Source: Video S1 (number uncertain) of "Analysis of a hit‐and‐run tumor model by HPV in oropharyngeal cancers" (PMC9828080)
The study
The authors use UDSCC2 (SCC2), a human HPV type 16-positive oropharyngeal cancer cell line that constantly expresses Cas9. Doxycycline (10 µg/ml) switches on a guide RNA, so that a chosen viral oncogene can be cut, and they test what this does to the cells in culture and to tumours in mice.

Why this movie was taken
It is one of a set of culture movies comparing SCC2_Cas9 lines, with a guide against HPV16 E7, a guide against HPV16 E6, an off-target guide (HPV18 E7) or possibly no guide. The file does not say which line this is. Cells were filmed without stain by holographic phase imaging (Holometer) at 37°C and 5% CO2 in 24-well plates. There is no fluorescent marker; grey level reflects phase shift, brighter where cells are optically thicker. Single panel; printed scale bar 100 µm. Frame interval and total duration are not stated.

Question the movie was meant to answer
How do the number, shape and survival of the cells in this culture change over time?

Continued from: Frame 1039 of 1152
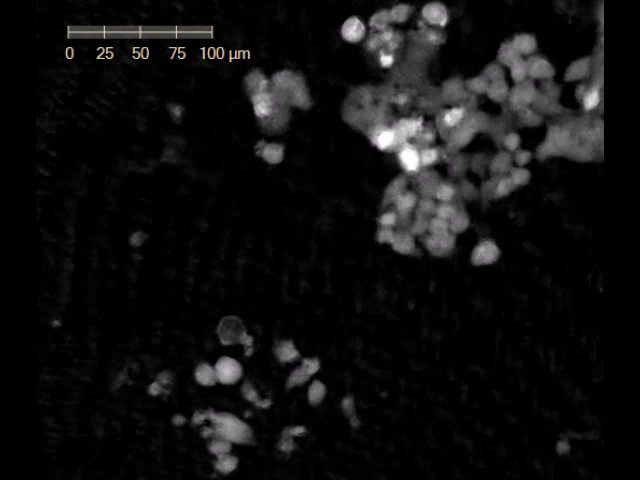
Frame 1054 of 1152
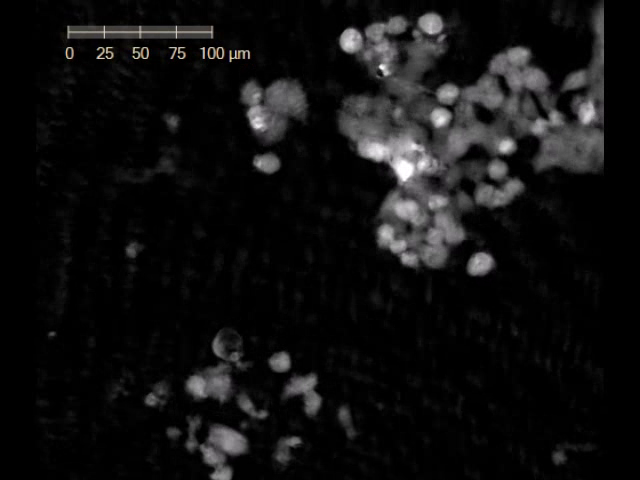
The tumour cells go through another burst of division. Beside the broad flat patch, a cell rounds up early and is quickly replaced by two small bodies, consistent with mitosis. At the lower cluster's edge, another rounds, lengthens and becomes smaller lobes, probably also dividing, though crowding blurs the count. In the upper cluster, the suspected mitotic cell turns ragged, then rounds again beside a second round body. It keeps its diameter of about 12–13 µm and most of its thickness, instead of halving, so the second body is probably a neighbour that has rounded up, and both may be in mitosis. The cell outside the cluster stays round and single.

On the flank, cells round while the strip below them pulls away and widens the gap, probably by contraction and loosened adhesions.

In the distant group, the long-undivided sphere becomes lobed, then ragged: delayed division with re-spreading or blebbing before death would both fit. The ring-shaped cell remains a ghost. A dark hole in the knot above the cluster comes and goes abruptly, probably a phase-reading error in dense material, so it is doubtful evidence of damage.

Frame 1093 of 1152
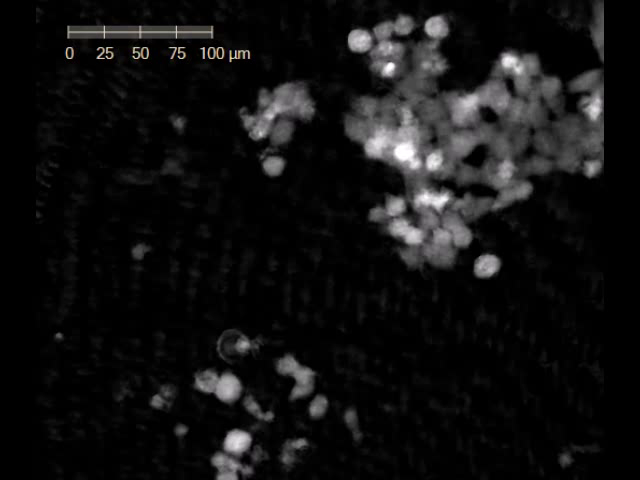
The tumour cells are knitting into a near-continuous sheet, and the upper cluster's two round bodies probably both divide. They break almost together into several smaller lobes, then flatten quickly into a thick ridge within the sheet and stay there. Near-simultaneous cytokinesis of two neighbours followed by renewed adhesion fits best; blebbing of two rounded cells that re-spread remains possible, while death is unlikely because the material re-attaches.

Flank cells spread and join the broad flat patch early, closing most gaps. The strip below them lengthens, and a slit later reopens above it, probably under tension. In the group above the flank, a cell rounds and is soon replaced by smaller bodies, probably a division; a neighbour then rounds and becomes a thick, two-lobed body by the end, probably another.

In the distant group, the ragged former sphere gives way to a smooth round cell beside a lumpy one, making death less likely. An uneven cell below contracts into a thick sphere, possibly entering mitosis. The ghost thins further. The foursome turns increasingly granular, suggesting local damage, while the cell outside the lower cluster remains undivided.

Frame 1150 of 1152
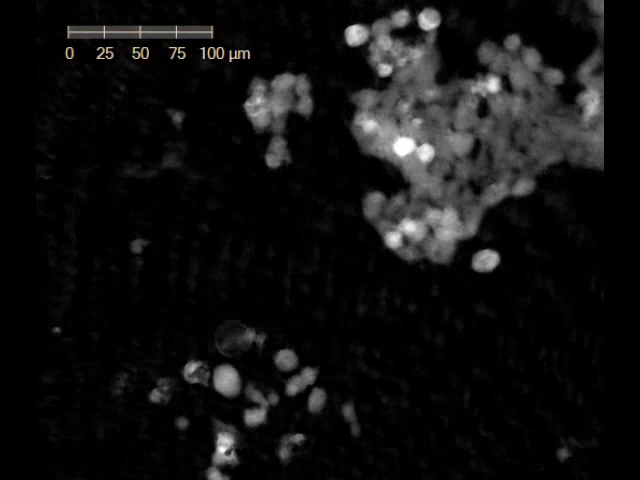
The tumour cells end the movie as a tightly joined sheet that is still dividing, with death confined to single cells. The upper and lower clusters merge broadly: the thick bodies between them flatten, the slit above the strip closes late, and the central hole shrinks, probably as lamellae and new contacts seal the gaps.

In the distant group, the thick sphere is quickly replaced by smaller lobed bodies, supporting the mitosis I suspected, though one remnant ends thick, ragged and pitted. The lumpy cell beside the smooth round one moves off and hollows out, suggesting damage, while the ghost fades further. The foursome's lowest cell breaks into ragged lumps, then resolves into two small bodies that rejoin its neighbours; blebbing division is likelier than death. The cell outside the lower cluster never divides, probably arrested or poorly attached.

Overall, proliferation outpaces loss here, arguing against effective culture-wide arrest or killing, but an off-target guide, no guide or incomplete cutting cannot be separated.

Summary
These HPV16-positive carcinoma cells normally rely on E7 to inactivate Rb and on E6 to remove p53, as known from other work [PMC2699838, PMC10902388]; neither pathway is visible here. At frame 1 the cells are sparse, single or loosely grouped, and they attach and change shape until about frame 145. Clear divisions begin between frames 145 and 226: cells round up, thicken, split and re-flatten. More than thirty visible or probable divisions follow, recurring in nearly every long interval. The cluster seen first drifts out of view by about frame 180; in the one that replaces it, cells repeatedly heap up and re-spread, probably by actomyosin contraction and renewed adhesion. After about frame 820, thin spread cells bridge the groups, and by frame 1150 they form a nearly continuous sheet. Loss stays local: one cell shrinks and fragments by frame 580, a small one dwindles to a shred by about 781, and one in the distant group becomes a ring by frame 988 and a faint disc by 1150. That group first divides clearly at about frames 667–691 and stays sparse.

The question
The movie answers this partly. Cell number rises through repeated division, although early field shifts (frames 1–226) and later crowding prevent a reliable count. The cell-covered area, which includes spreading, grows about 2.9-fold between frames 291 and 1143. By the same measure two of the study's companion movies grow about 3.8-fold and a third not at all (about 0.85-fold), so this culture grows, less than two companions and unlike the one that stalls. Shape changes from separate spindle, oval or round cells (frames 1, 580) to a joined sheet with thick cells on top (frames 988, 1150). Most cells survive; convincing deaths are few, and several ragged cells recovered. Proliferation therefore outpaces loss. This argues against effective culture-wide arrest or killing, but the line, guide status and frame interval are not stated for these movies, so it cannot show what cutting E6 or E7 does.

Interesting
1. Death takes two forms. One cell condenses and fragments (frames 460–580), whereas another becomes a ring about 20 µm wide and then a dim disc about 25 µm wide (frames 988–1150). This could mean apoptosis alongside lytic death, or secondary necrosis. A similar dim ring appears in a faster-growing companion, so it need not reflect loss of E6 or E7. Confidence is moderate. Caspase-3/7 reporters with propidium iodide, with and without caspase inhibition, would test it.

2. One cell in the loose group stays thick and single from about frame 613 to 839, reaching roughly twice the phase of a normally dividing cell, then splits into three bodies by frame 841. It may descend from a pair that fused back into one body near frame 471. Failed cytokinesis followed by a multipolar division would fit, and p53 loss favours multipolar division of tetraploid cells elsewhere [PMC3208627]. Confidence is moderate for the three-way split, low for the cause. Other cells stay round to the end: one outside the cluster from about frame 655 and one above it from about 703, through arrest or poor adhesion. Histone, centrosome and FUCCI reporters would separate these.

3. The dense region gains far more area than the distant group, about 3.6-fold against 1.5-fold between frames 231 and 1143. Neighbour contact or secreted factors might help, or dividing cells may simply create density. Confidence is low, from one field. Varying plating density, exchanging conditioned medium and tracking lineages would test it.

